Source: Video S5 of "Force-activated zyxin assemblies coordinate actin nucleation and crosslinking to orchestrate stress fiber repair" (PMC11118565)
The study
The authors use purified proteins to study how zyxin, a LIM-domain protein known to bind actin filaments under tension in elongated "patches", works with partner proteins in the repair of actin-myosin stress fibers. VASP is a known actin polymerization factor.

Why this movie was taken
It adds actin monomers to an assay with zyxin and VASP. No cells are present. Myosin fixed to a coverslip pulls on pre-formed filaments once ATP is added. Imaging is by TIRF, with a stated interval of 3 s. There are examples with myosin V (plus-end directed) and myosin VI (minus-end directed); text cards and labels name the condition. The myosin VI label reads 25 nM zyxin, 50 nM VASP, 0.5 µM G-actin (30% ATTO 488) and 4 µM profilin. Panels, left to right: merge, zyxin (magenta in merge), VASP (yellow), actin (cyan, filaments and added monomer); single channels are inverted, so dark means signal. Clock is min:s; scale bar 2 µm.

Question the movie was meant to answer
When actin monomers are available under myosin force, how do the actin, zyxin and VASP signals change over time and relative to each other, with each motor?

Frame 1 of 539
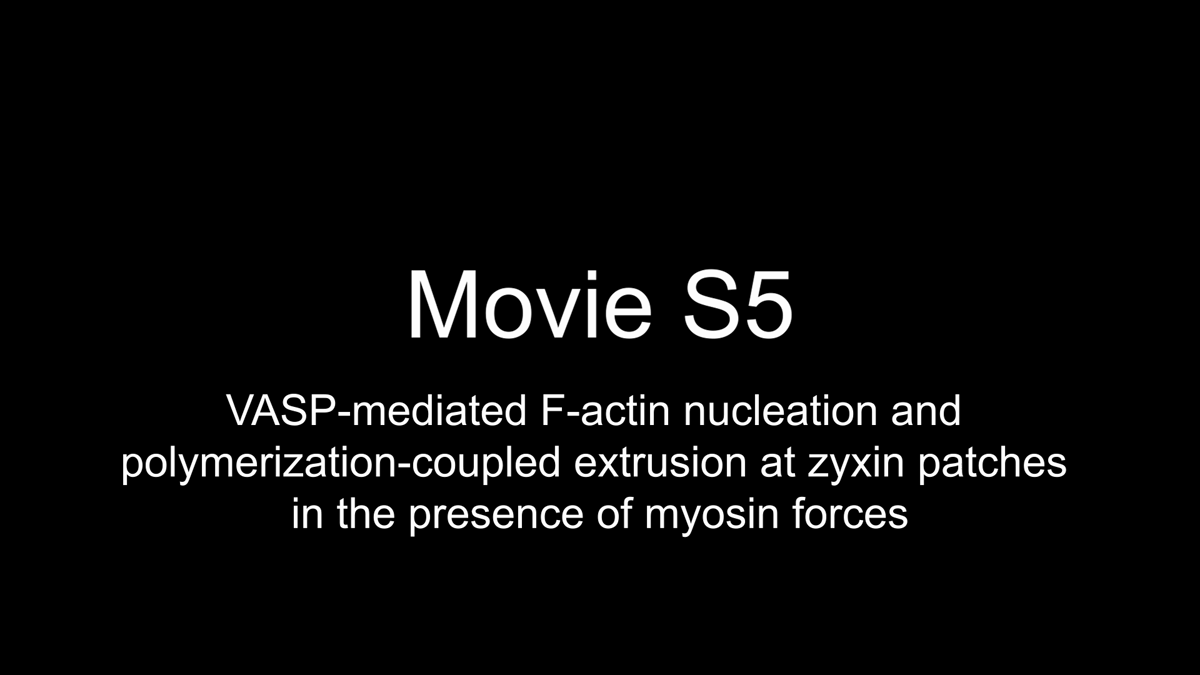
The system is a minimal stress-fiber repair module rebuilt from purified parts: actin filaments, surface-bound myosin, zyxin, VASP and actin monomers. With ATP, fixed myosins walk along the filaments and so slide them; where motors on one filament work against each other, or against an anchored stretch, the actin between them should come under tension. Zyxin's C-terminal LIM domains are known to bind such strained actin in patches, while its N-terminal proline-rich repeats bind VASP's EVH1 domain. VASP is a tetramer that, in other work, captures monomers and profilin-actin, elongates barbed ends and bundles filaments. Profilin, in excess over actin in the myosin VI mix, should suppress spontaneous nucleation and pointed-end growth, so new actin would probably appear where VASP is concentrated.

The experiment asks whether a force-made zyxin patch becomes a site of actin assembly, and whether this holds for motors of opposite direction: myosin V drives filaments pointed end first, myosin VI barbed end first. Useful readouts are the order in which zyxin, VASP and actin accumulate, and whether new filaments emerge from the patches.

No molecules are visible yet. The opening card states the authors' conclusion, nucleation and "polymerization-coupled extrusion" at zyxin patches, which the recordings still have to show.

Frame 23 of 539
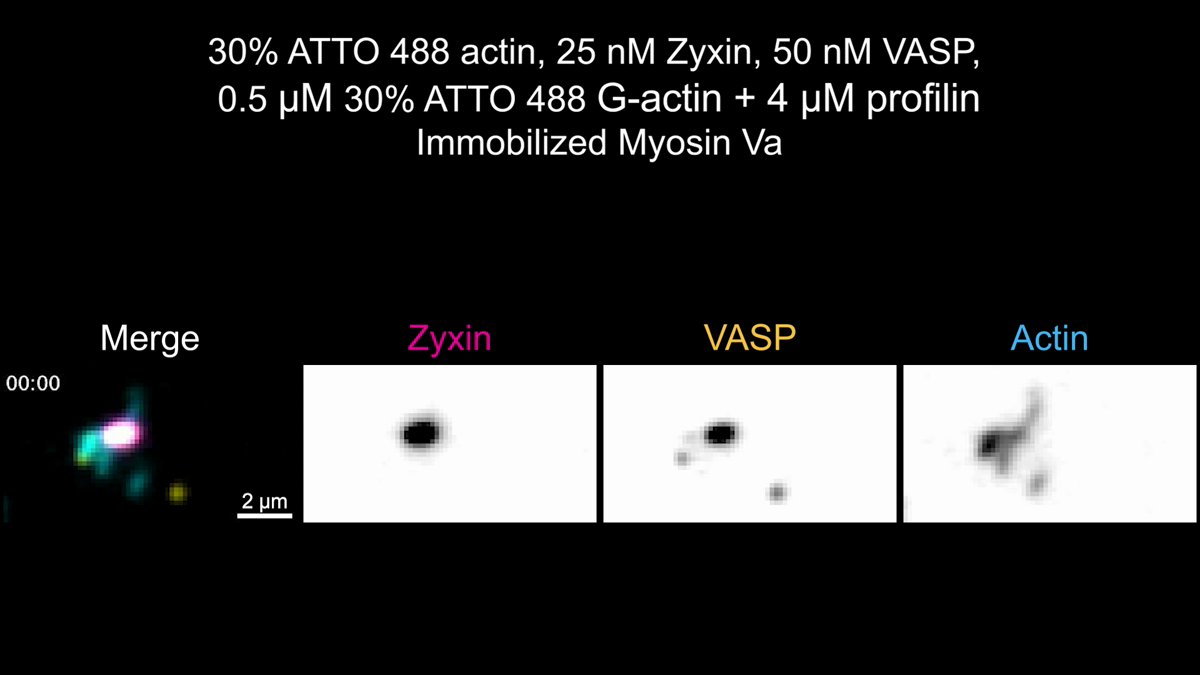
At the start of the myosin Va recording, zyxin and VASP are already concentrated together in one compact patch, a little over 1 µm long, on a small cluster of actin filaments. VASP is probably held there by zyxin's proline-rich repeats, but because the patch already exists at 00:00, the order of arrival cannot be read here.

Zyxin does not simply follow the amount of actin. The densest actin lies about 1 µm to one side of the patch, with almost no zyxin, while the patch sits on fainter actin where a curved arm leaves the cluster. That fits selective binding to a strained stretch, though self-association of zyxin and VASP could also keep the patch compact. VASP also forms weak spots without zyxin, one by the dense actin and one off the filaments, so it does not need zyxin everywhere.

Profilin is in this mix too. No growth can be judged from this single time point; the patch is the site to watch for new actin.

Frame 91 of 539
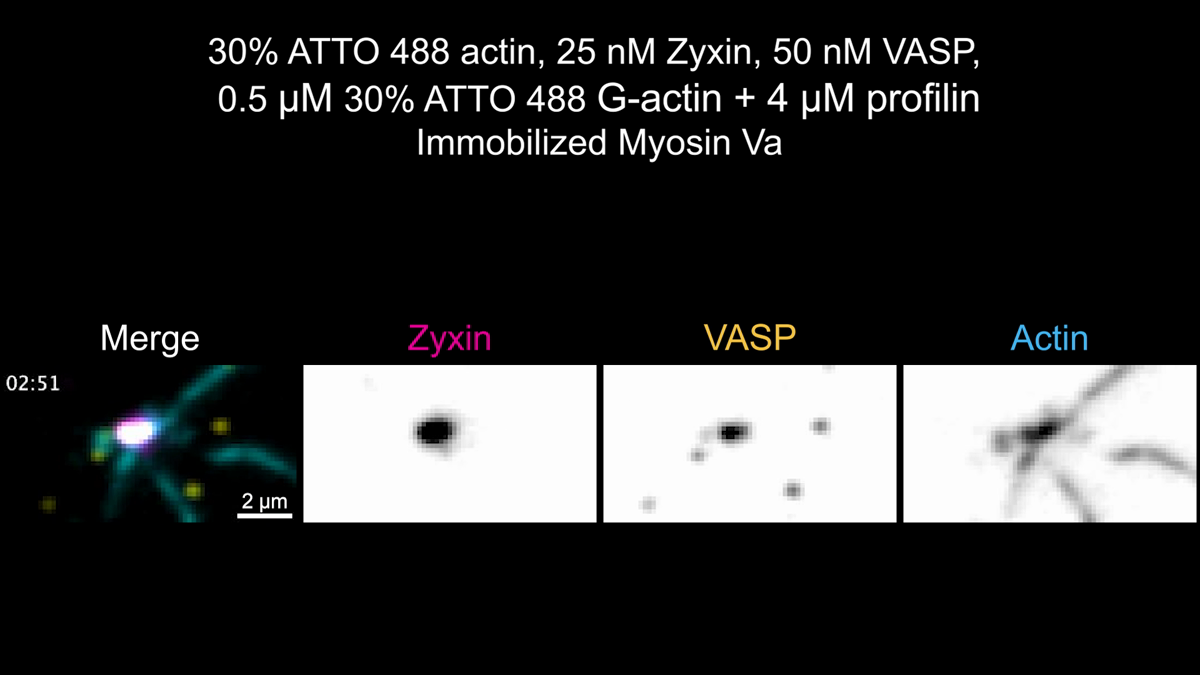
The zyxin–VASP patch acts as a hub from which actin arms extend and break away. The few short stubs at the start become arms several micrometres long, and the outer end of one advances about 1 µm per 30 s up to 01:48. VASP probably holds barbed ends in the patch and feeds them profilin-actin while myosin V pulls the filaments outward, pointed end first, which would lengthen an arm while its base stays attached. Capture happens too: a separate filament on the opposite side curls by 01:24 and merges with the patch by 01:42.

At 01:57 a second, strong zyxin–VASP spot lights up on the long arm, about 3.5 µm from the patch. It lasts a single 3 s frame, and by 02:00 the arm has broken away from the patch. The flash may report strain just before rupture, although a patch carried briefly onto the surface would look similar. Another arm arches from 01:54 and is straight again by 02:42, as if growth had outpaced motor pulling or the tip had met resistance.

Zyxin in the main patch changes little. VASP there falls abruptly at 02:06, recovers at 02:33 and keeps swinging from frame to frame, so it exchanges or rearranges faster than zyxin without a sustained loss.

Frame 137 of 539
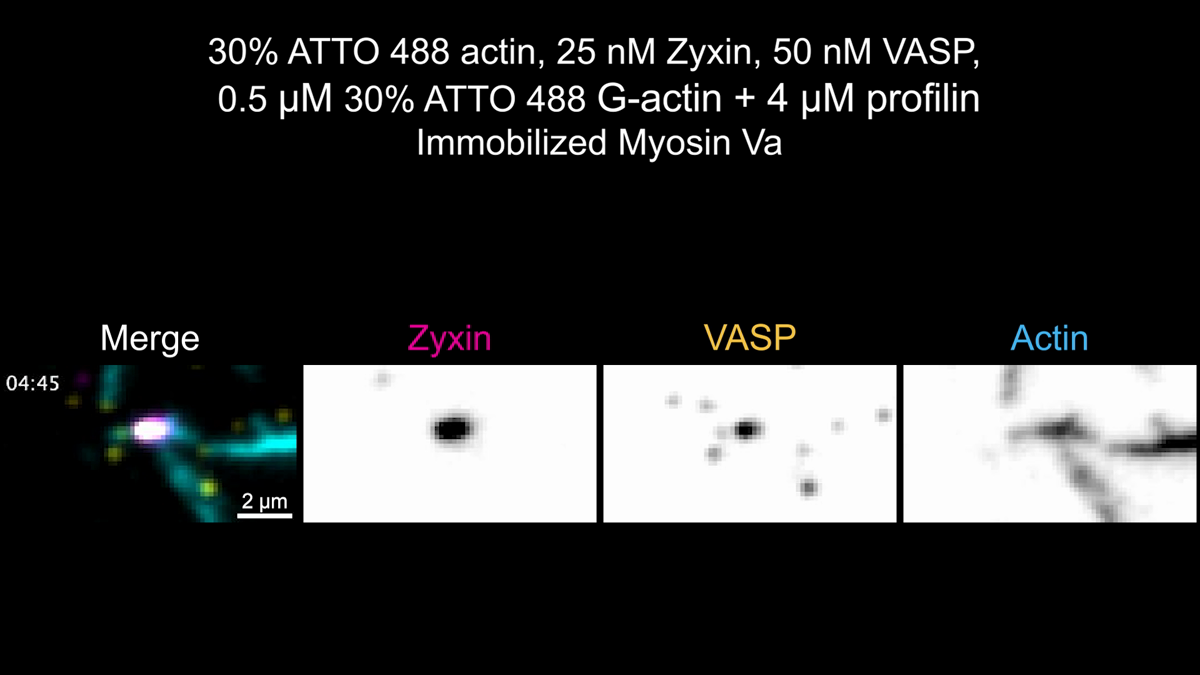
The zyxin–VASP patch now repeats the cycle of arm formation and release, so it appears to outlast the filaments it sends out. The long arm bends at 03:09 and by 03:27 lies clear of the patch. A short stub is visible on that side at 03:48 and reaches roughly 2–3 µm by 04:06. At 04:24 actin spans from the patch to neighbouring filaments, but by 04:45 a gap has opened beside a brighter bundle, probably formed as released filaments overlap. An arm on the opposite side also detaches between 03:48 and 04:06.

Replacement arms fit renewed assembly at the patch, with myosin V pulling filaments away. The stub's advance, near 0.1 µm/s, exceeds the roughly 15 nm/s expected for unassisted barbed ends in 0.5 µM actin. In other work 50 nM VASP gave about 25 subunits/s, near 70 nm/s, but in 2 µM actin [PMC4543927], four times the concentration here. VASP acceleration alone is therefore probably too slow, and sliding of stored or captured filament likely adds to it.

Zyxin stays compact. VASP fluctuates between frames, largest near 04:30 and small again at 04:45.

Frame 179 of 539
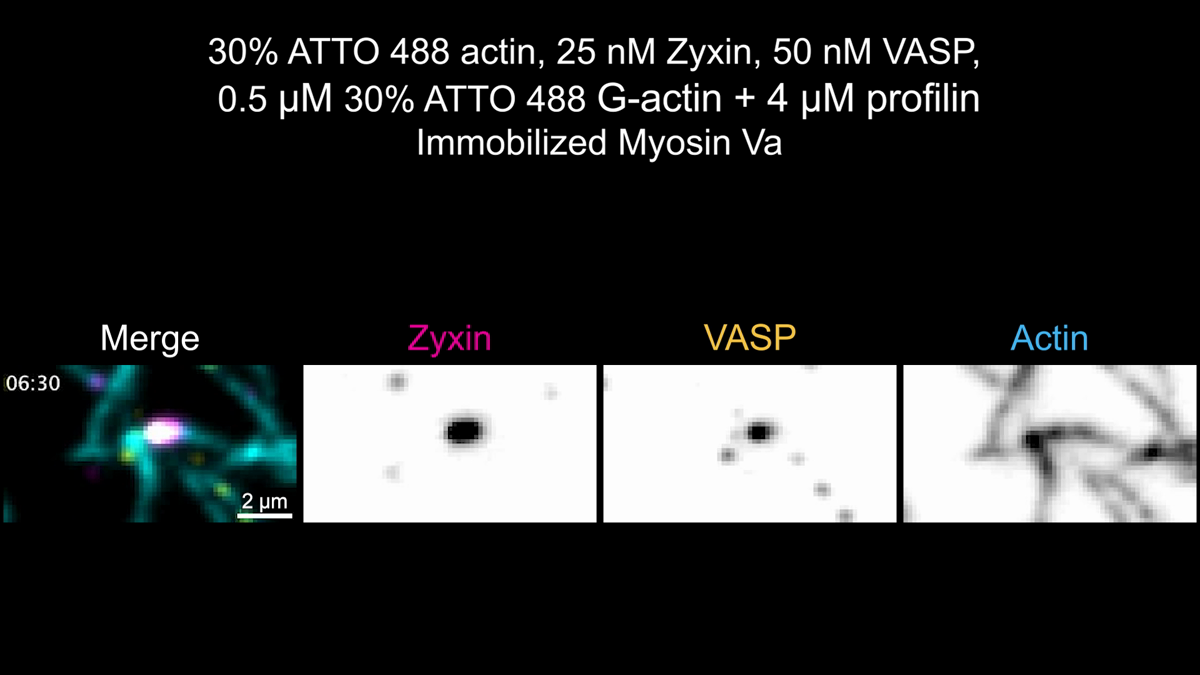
The zyxin–VASP patch goes through another cycle of loading and outgrowth, in which a captured filament takes part. Its lower arm detaches by 05:03, leaving a short, nearly isolated actin rod. The rod becomes slightly denser at 05:18–05:21, and a neighbouring filament joins it by 05:24–05:30. The larger step in actin follows, between 05:30 and 05:42, and VASP peaks briefly with it at 05:30–05:36. The small early rise in the isolated rod fits VASP-driven assembly, but the larger one could be bundling with the filament that has just arrived.

A new arm then emerges, advancing roughly 1 µm between 05:54 and 06:12 and forming a curved bridge toward the neighbouring bundle by 06:30, as expected if myosin V draws filament out of the store. By 06:30 actin over the patch is fainter, and the densest actin lies about 1 µm to one side, where the other arm converges.

Actin also roughly doubles across the rest of the field in this interval, so filaments are accumulating on the surface well beyond the patch, by growth, landing or both. Zyxin remains compact and nearly constant.

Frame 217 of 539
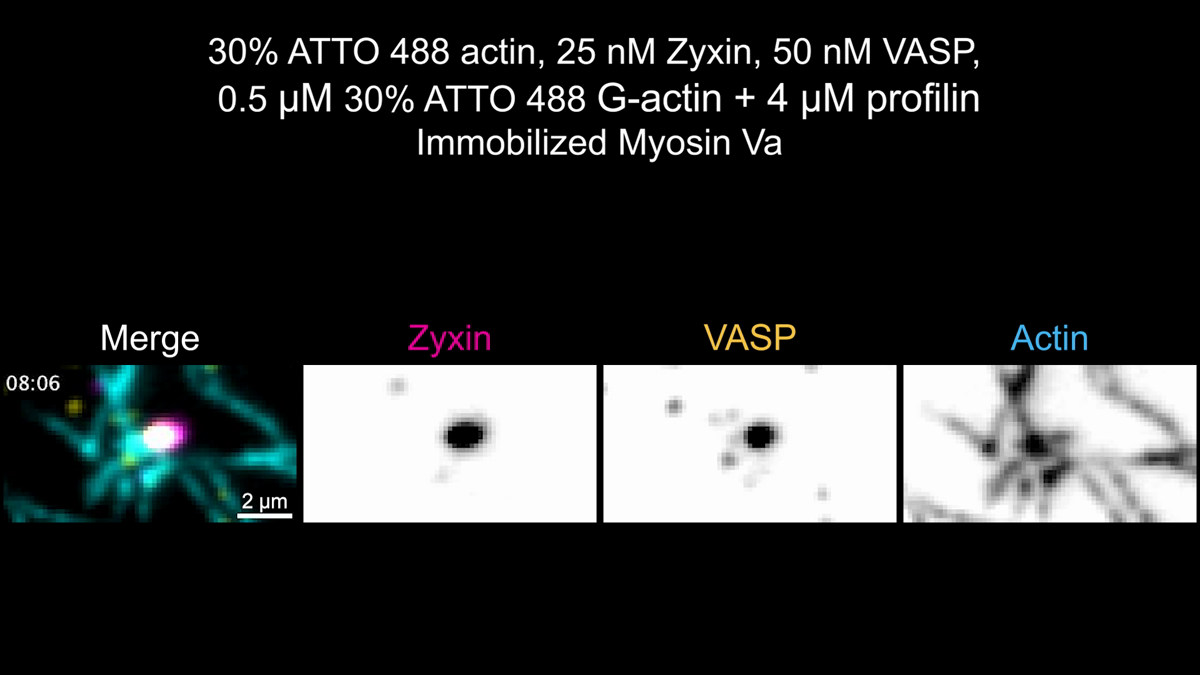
The patch empties and reloads, with VASP falling first. VASP is already small at 06:30 and stays small until 06:57, while actin over the patch drops by about a third between 06:30 and 06:42 as its link to the neighbouring bundle breaks. Fewer VASP crosslinks may have let the filaments go, although a release that carried VASP away would look alike.

The recovery is abrupt. Between 06:57 and 07:03 VASP in the patch about triples and actin over it nearly doubles, and actin then keeps rising to 07:21. A filament bearing VASP draws up beside the patch from 06:54, so delivery or capture probably contributes to the first jump, with VASP-driven assembly possible in the slower rise. From 07:51 to 08:06 a fan of arms, each about 1–2 µm long, spreads from the patch and the dense actin beside it, either as several elongating filaments pulled apart by myosin V or as a splaying bundle. VASP stays high throughout while actin over the patch falls back, so VASP level alone does not set how much actin is held.

Zyxin stays compact, though its saturated display could hide changes. At 08:06 faint zyxin and VASP appear among the new arms.

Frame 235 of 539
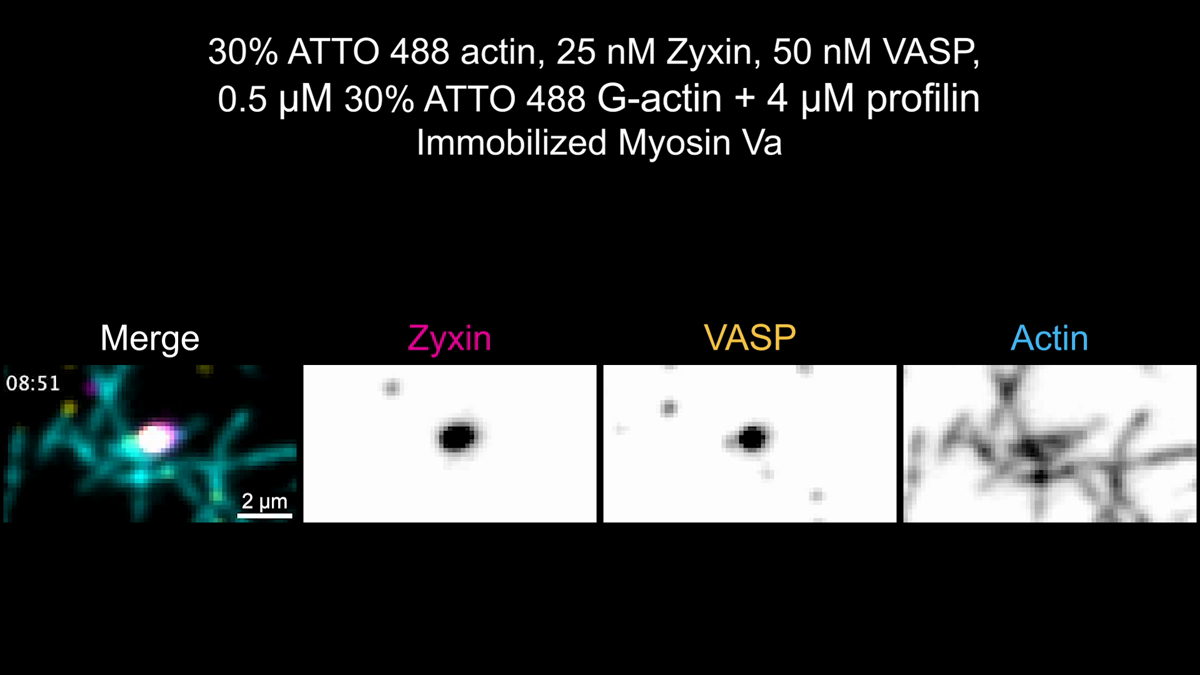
The zyxin–VASP patch remains a hub for filament turnover, but this interval also shows how much the motors can do alone. The fan thins as its short arms shift and merge, while actin in the neighbouring focus, about 1 µm from the patch, swells at 08:27 and shrinks by 08:36. VASP does not rise there, so overlap or bunching of filaments fits better than a burst of assembly. By 08:42 a filament links this focus to the neighbouring bundle, and from 08:42 to 08:51 an arm from the patch itself advances about 1 µm.

That is again near 0.1 µm/s. Yet a curved filament that enters from outside glides past the patch, its rear end travelling at least 1 µm in the same 9 s. Myosin V sliding alone could therefore set the arm's speed, with VASP-driven assembly supplying length at its base.

Zyxin stays compact. The faint zyxin among the arms disappears by 08:12, while a small VASP spot lingers beside the patch.

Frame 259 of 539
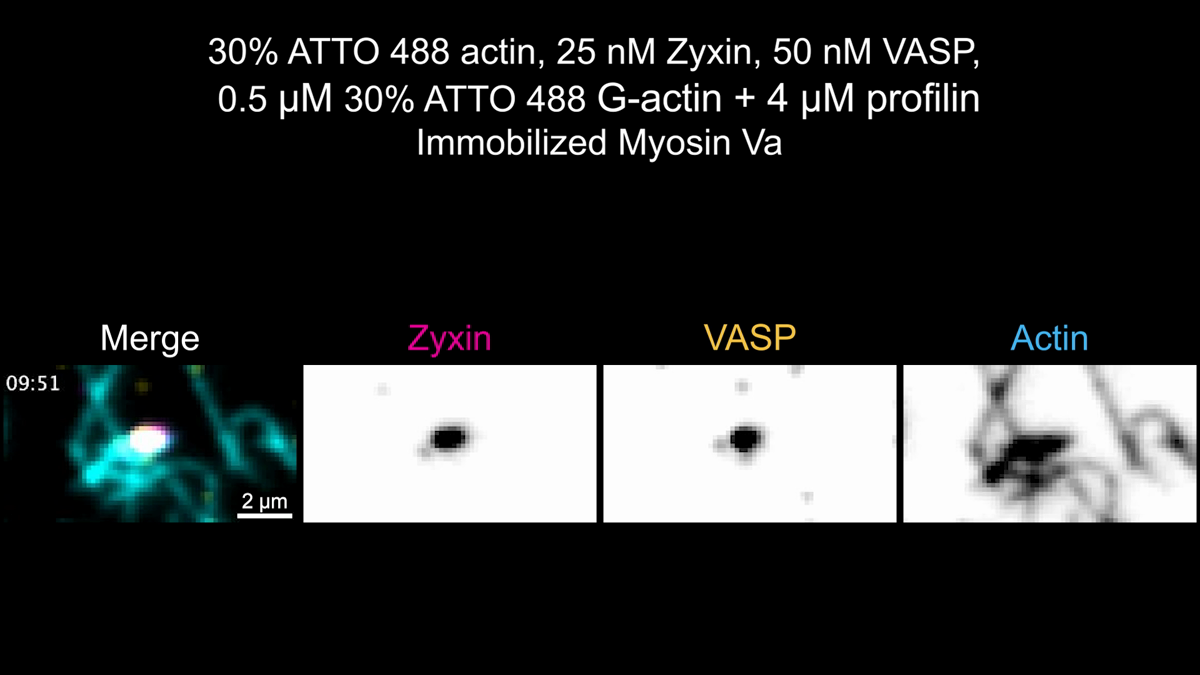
The patch gains a large store of actin, and most of it arrives abruptly. Its latest arm still extends at 09:00, has curled or broken by 09:09, and is a short stub by 09:21. Actin beside the patch then becomes somewhat denser through 09:39. At 09:42 a straight filament or bundle, more than 3 µm of it in view, runs in from outside the field to the neighbouring focus. By 09:45 that outer stretch has gone and a thick wedge of actin covers the patch, with a dense band 2–3 µm long running into the focus.

Actin over the patch rises by about half in those 6 s, while the rest of the field does not brighten. That is too fast for polymerization to be the main source, and fits an existing bundle that was captured and collapsed onto the aster, perhaps by motor pulling. VASP in the patch probably helps to crosslink and hold it. VASP-driven assembly could still account for part of the slower rise before 09:42.

Zyxin and VASP hardly change through 09:48, so actin can rise without a matching gain in either, within saturated displays. At 09:51 a faint zyxin lobe appears along the dense band, where a weak VASP spot already sat.

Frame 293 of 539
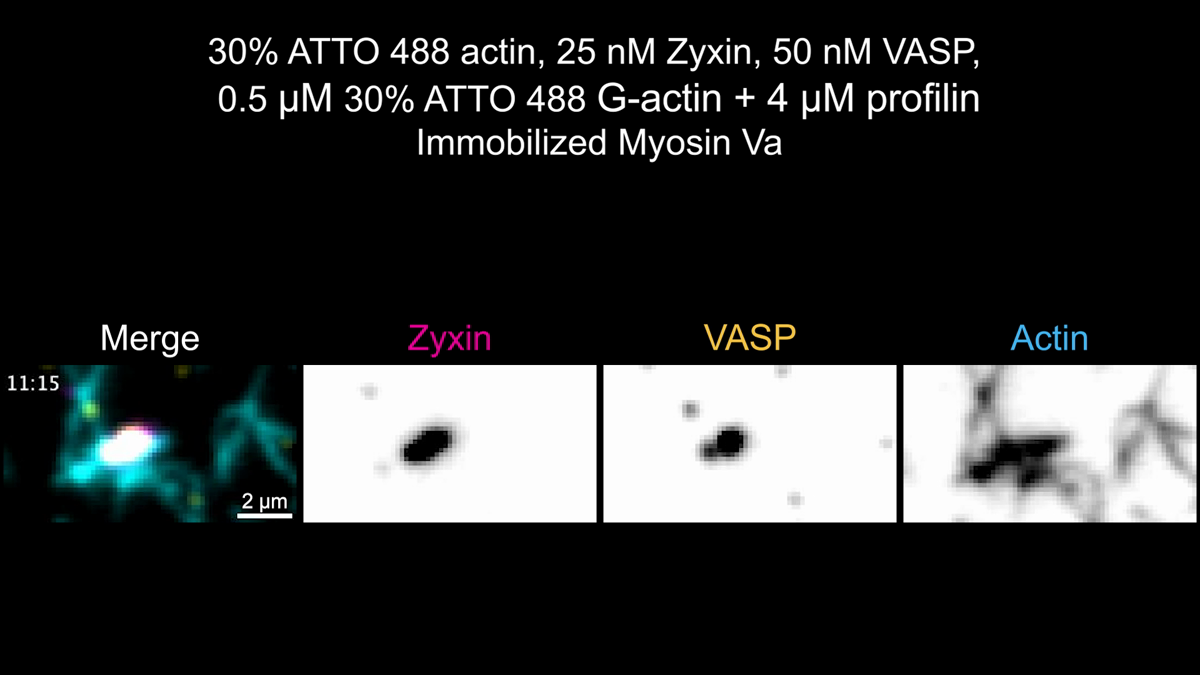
The zyxin–VASP patch is now expanding along the dense actin, the first clear growth of zyxin in this recording. The zyxin domain lengthens from about 1.4 to 1.9 µm by 10:12, and its area roughly doubles, from 0.9 to 1.8 µm², by 10:30, then holds. Its far end keeps its place relative to off-filament VASP spots, so the patch lengthens rather than travels.

Actin came first. In the lobe a weak VASP spot preceded zyxin, and VASP became strong at 09:54 and again from 10:03. Zyxin there filled in between about 10:06 and 10:30. VASP may therefore have helped to crosslink the new actin and to retain zyxin, while tension between opposing motors could have supplied zyxin sites. Fusion with a ready-made patch is less likely, because the zyxin lobe brightens in place and no separate zyxin patch approaches. VASP then fluctuates in the lobe while zyxin stays, so zyxin is the steadier scaffold once established.

The thick actin over the patch persists without an obvious release, while the adjoining bundle thins by 10:48 and thickens again by 11:15. Nearby, a long filament disappears between 10:18 and 10:33, leaving a hooked one, so motor-driven rearrangement continues around the patch.

